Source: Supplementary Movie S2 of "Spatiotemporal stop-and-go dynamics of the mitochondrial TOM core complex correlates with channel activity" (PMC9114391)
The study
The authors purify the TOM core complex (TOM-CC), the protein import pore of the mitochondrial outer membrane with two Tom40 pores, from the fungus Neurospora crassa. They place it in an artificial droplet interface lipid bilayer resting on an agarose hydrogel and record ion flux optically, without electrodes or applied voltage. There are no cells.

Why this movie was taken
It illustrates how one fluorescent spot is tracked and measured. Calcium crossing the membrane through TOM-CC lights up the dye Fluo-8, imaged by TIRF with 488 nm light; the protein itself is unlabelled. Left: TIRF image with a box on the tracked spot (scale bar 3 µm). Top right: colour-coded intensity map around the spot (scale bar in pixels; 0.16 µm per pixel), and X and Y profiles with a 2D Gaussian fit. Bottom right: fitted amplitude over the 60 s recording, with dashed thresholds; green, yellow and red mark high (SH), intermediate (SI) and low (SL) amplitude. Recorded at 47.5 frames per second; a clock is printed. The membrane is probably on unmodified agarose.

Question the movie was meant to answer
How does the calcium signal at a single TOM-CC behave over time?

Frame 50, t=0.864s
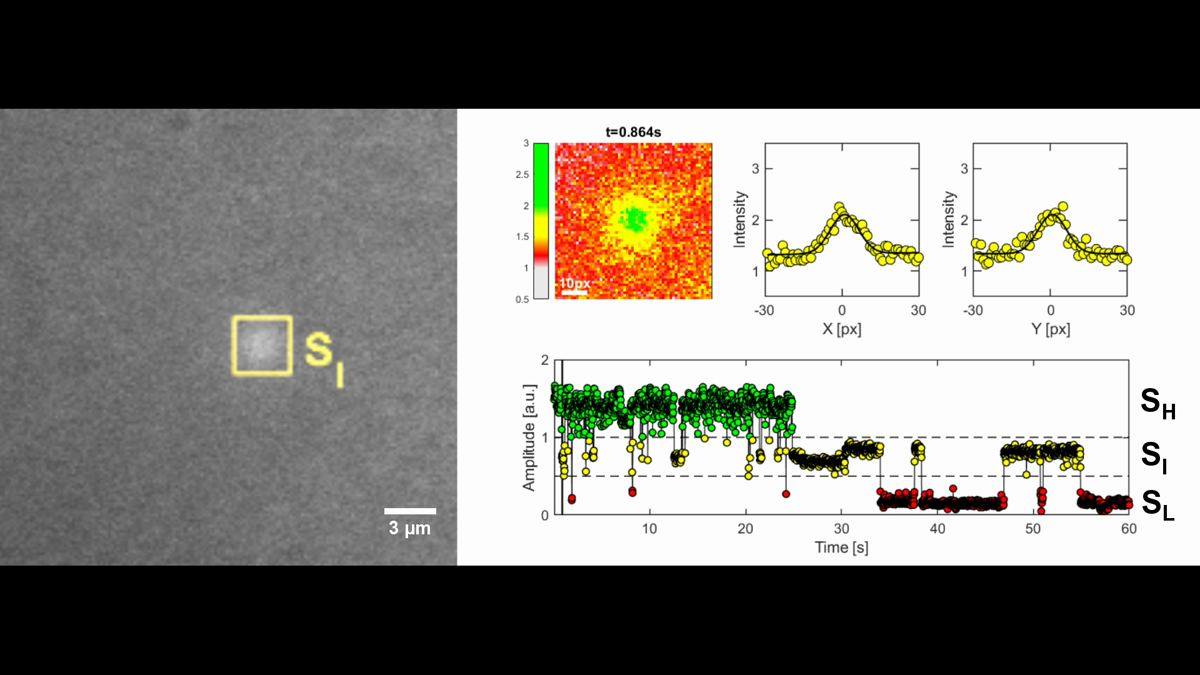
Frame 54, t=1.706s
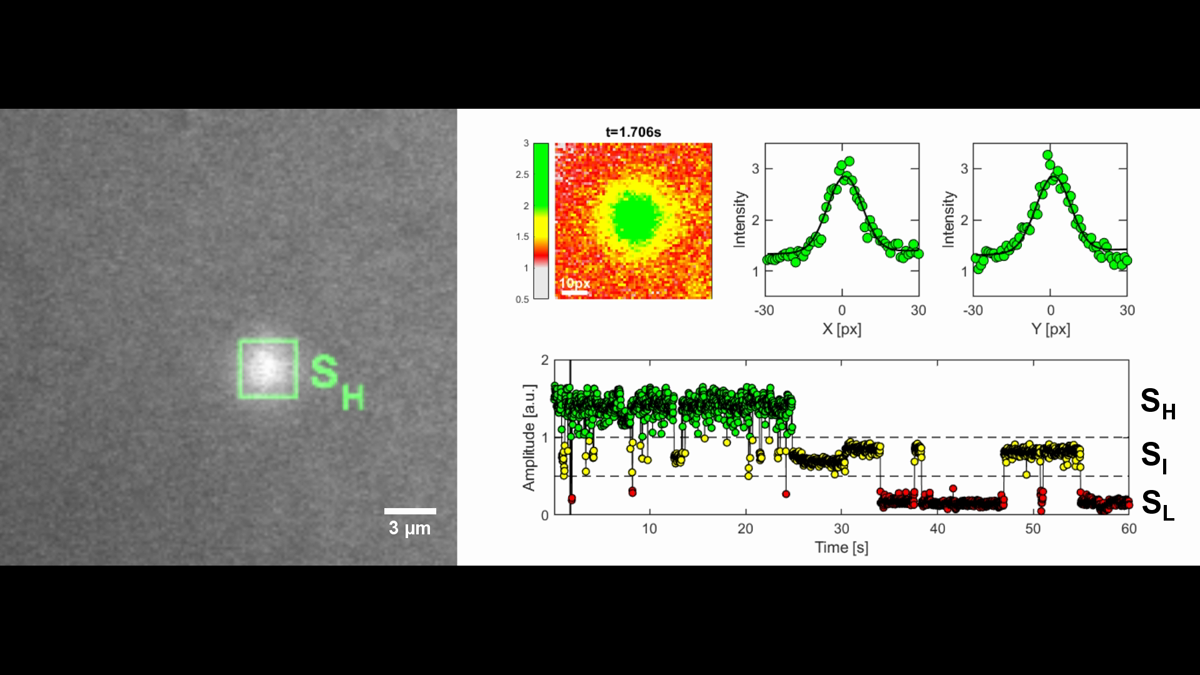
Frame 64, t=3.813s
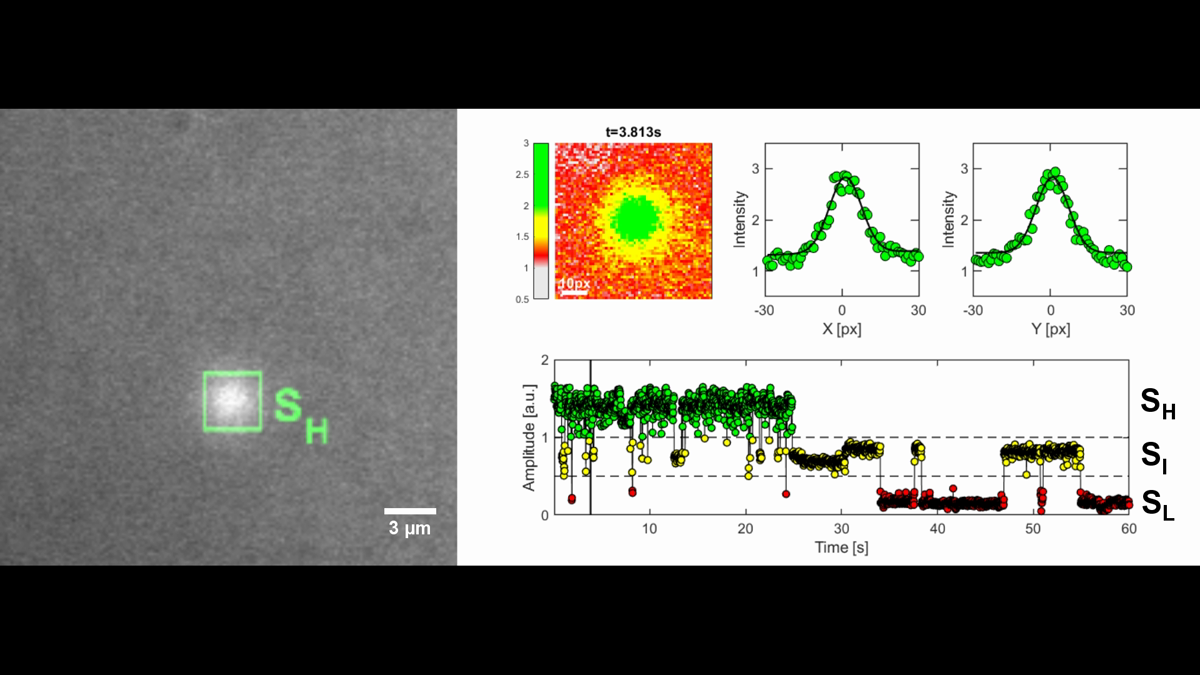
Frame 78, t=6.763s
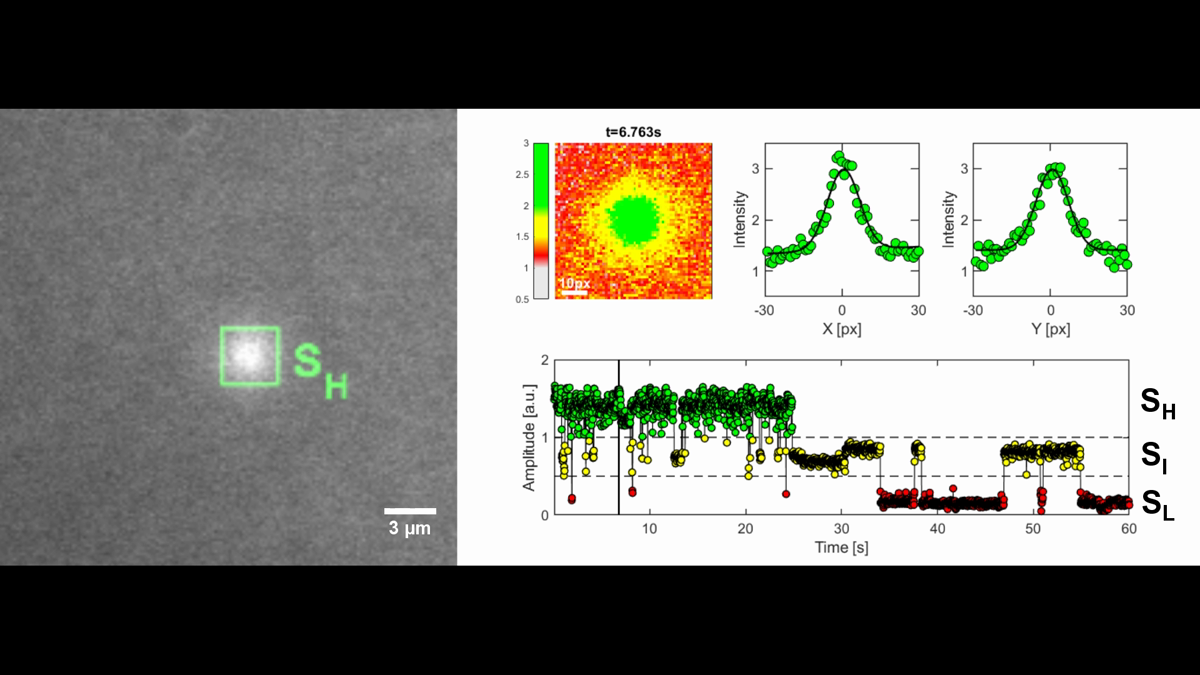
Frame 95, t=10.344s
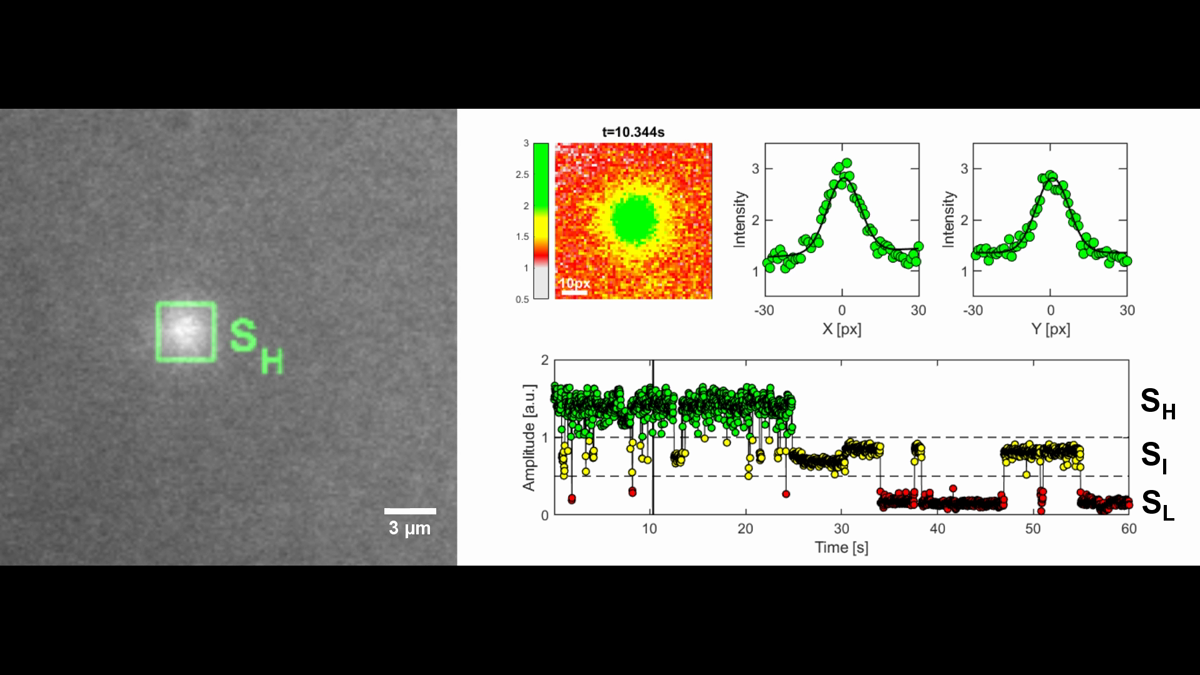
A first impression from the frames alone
The complex is held for a second while almost fully conducting, and closes only as it leaves. Seen: it stays within about 0.1 µm for about 1 s in S_H. Amplitude is about 12% lower, near 1.2, with visibly tighter scatter. The trace then dips through S_I to about 0.3, and 0.2 s later the complex is 0.5 µm away and back in S_H. This breaks a simple 'trapped means closed' rule. Inference: there may be two kinds of contact, one that holds without gating and one that gates. Alternatively, detachment itself may briefly strain both pores shut. The lower, quieter level could be a slightly narrowed open state seen only on contact.

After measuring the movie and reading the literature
Channel pauses for a second, almost fully open
In one recorded event, a single mitochondrial import-pore complex stopped moving for about 0.9 seconds while its calcium signal fell only about 12%, then went dark for a couple of camera frames around the time it left; the authors had already described this same event in their published reply to a reviewer.

Two tests would decide the mechanism: positions at every frame through release, and many pauses of this kind. Neither is available, because the movie shows every tenth frame and contains one such event. The mechanism therefore stays open.

TOM-CC is thought to dim when its Tom22 tails catch on the agarose beneath the membrane. The first reader noticed an exception: a complex that stopped for a second with its signal almost undiminished, then blinked dark as it left.

The pause is real. Gaussian fits place the spot within 0.03 µm for five samples between 7.18 and 8.02 s, while the usual step is 0.64 µm. None of 20,000 simulated free tracks came that close. The amplitude falls 12.4% relative to neighbouring open samples, with unchanged spot width. None of 72 other windows is as low, though one comes close (104.7 against 102.2). The tighter scatter is not significant (p=0.25).

The dip needs more care. Plotted markers give one intermediate point at 7.96 s and two dark points near 8.17 s. At 8.02 s the complex is open and still at its site; at 8.23 s it has moved 0.52 µm. Dip and release share one 0.2 s interval, in unknown order. One of two releases in this movie has a dark dip, and one of three dark dips in the open phase lies at a release; the other two occur during motion. Chance flicker is the simplest reading.

Why only 12%? Slight narrowing on contact is plausible. Stopped OmpF shows no level change, and this molecule later holds two half-open levels at one position. A small local optical difference or very fast flicker remains possible. No further open pause appeared in Movie S3 or on unmodified agarose in S7, where many dimmer holds were found; the Ni-NTA panel could not be tested.

The observation is not new. In the Peer Review File the authors describe this very event: a stop at 6.99 s for about one second, a 13.4% drop, a brief intermediate state about 50 ms before motion resumes, then the dark state. They softened the abstract accordingly. Fig. 2c plots the trace. Fig. S9c-d also plots immobile molecules with open-state points on Ni-NTA agarose, while Fig. 4 presents the general rule that tethering closes pores. Simulations restraining Tom22 support partial narrowing in principle.

Verdict: observation confirmed in one event, mechanism undecided, already in the paper's own files. Only the ideas of weak, hardly gating tethers and closure on detachment go beyond it, and both are untested.

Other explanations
1. Dip is chance flicker: about 75%. Brief dips are frequent in the 25 s S_H phase. Three reach S_L, at 1.88, 8.17 and 24.18 s. The first falls while the complex moves (about 0.9-1.6 µm between samples around it) and the third while it moves 0.25-0.5 µm per sample; neither is at a release, so 1 of 3 dips is. The release after 13.28 s has no S_L dip, so 1 of 2 releases has one. A later S_L burst near 51 s happens with the complex trapped before and after.
2. Detachment strains both pores shut: about 10-15%. Not excluded; needs full-rate positions.
3. Two classes of contact, gating and non-gating: about 20%. This pause is at 88% of S_H, the 12.7 s pause at about half. One example of each cannot separate two classes from a continuum, and every other hold that I found on unmodified agarose in S7 is at a low (S_I-like) level.
4. Sub-frame flicker to S_I: about 15%. About 25% of the time in S_I would give the same mean, but should add scatter unless much faster than 21 ms; scatter was not larger.
5. Local illumination, dye or height effect at the site: about 20%. Width is unchanged, and the authors' fit includes a tilted background, but a small local difference is not ruled out.
6. Tracking or display artefact: excluded for the pause; fits and box centres agree, and successive frames differ.

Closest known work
PMC9114391 (source; opened, with its peer review file and Fig. S9): same molecule, same event, nearly the same numbers (13.4% vs my 12.4%); Fig. S9c-d plots other immobile molecules in S_H. What it does not propose: two kinds of contact, or closure driven by detachment. Left as new: only those untested ideas, plus the small timing correction (still at the site at 8.02 s).
PMC12648644 (opened): simulations in which restraining Tom22 narrows Tom40 and cuts cation flux by about 50%, called possibly one of the intermediate states. Same: graded narrowing on tethering. Different: no such event and no 12% level. 
PMC10086847 and PMC6527062 (search results only, not opened): optical recording or tracking of other proteins in droplet bilayers; neither abstract concerns TOM.

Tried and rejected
Interleaving Movie S1 to double time resolution: the frames I could decode are the same raw frames, with identical amplitudes. S_H-pause search with box tracking: recovered the known S2 pause (ratio 0.88), found none in S3 or OmpF S6; S7 tracking was poor. S7 redone without boxes: on unmodified agarose it found many holds, all with median amplitude 24-63 (S_I-like or weaker), and none at S_H level (about 100-125); on Ni-NTA agarose it failed its own control, missing spots that are visibly immobile, so that panel counts for nothing. Reading every full-rate point from the plotted trace: markers overlap too much, so only isolated outliers were timed. Movement-dependent amplitude: in moving S_H samples amplitude does not correlate with step size (r=0.01).

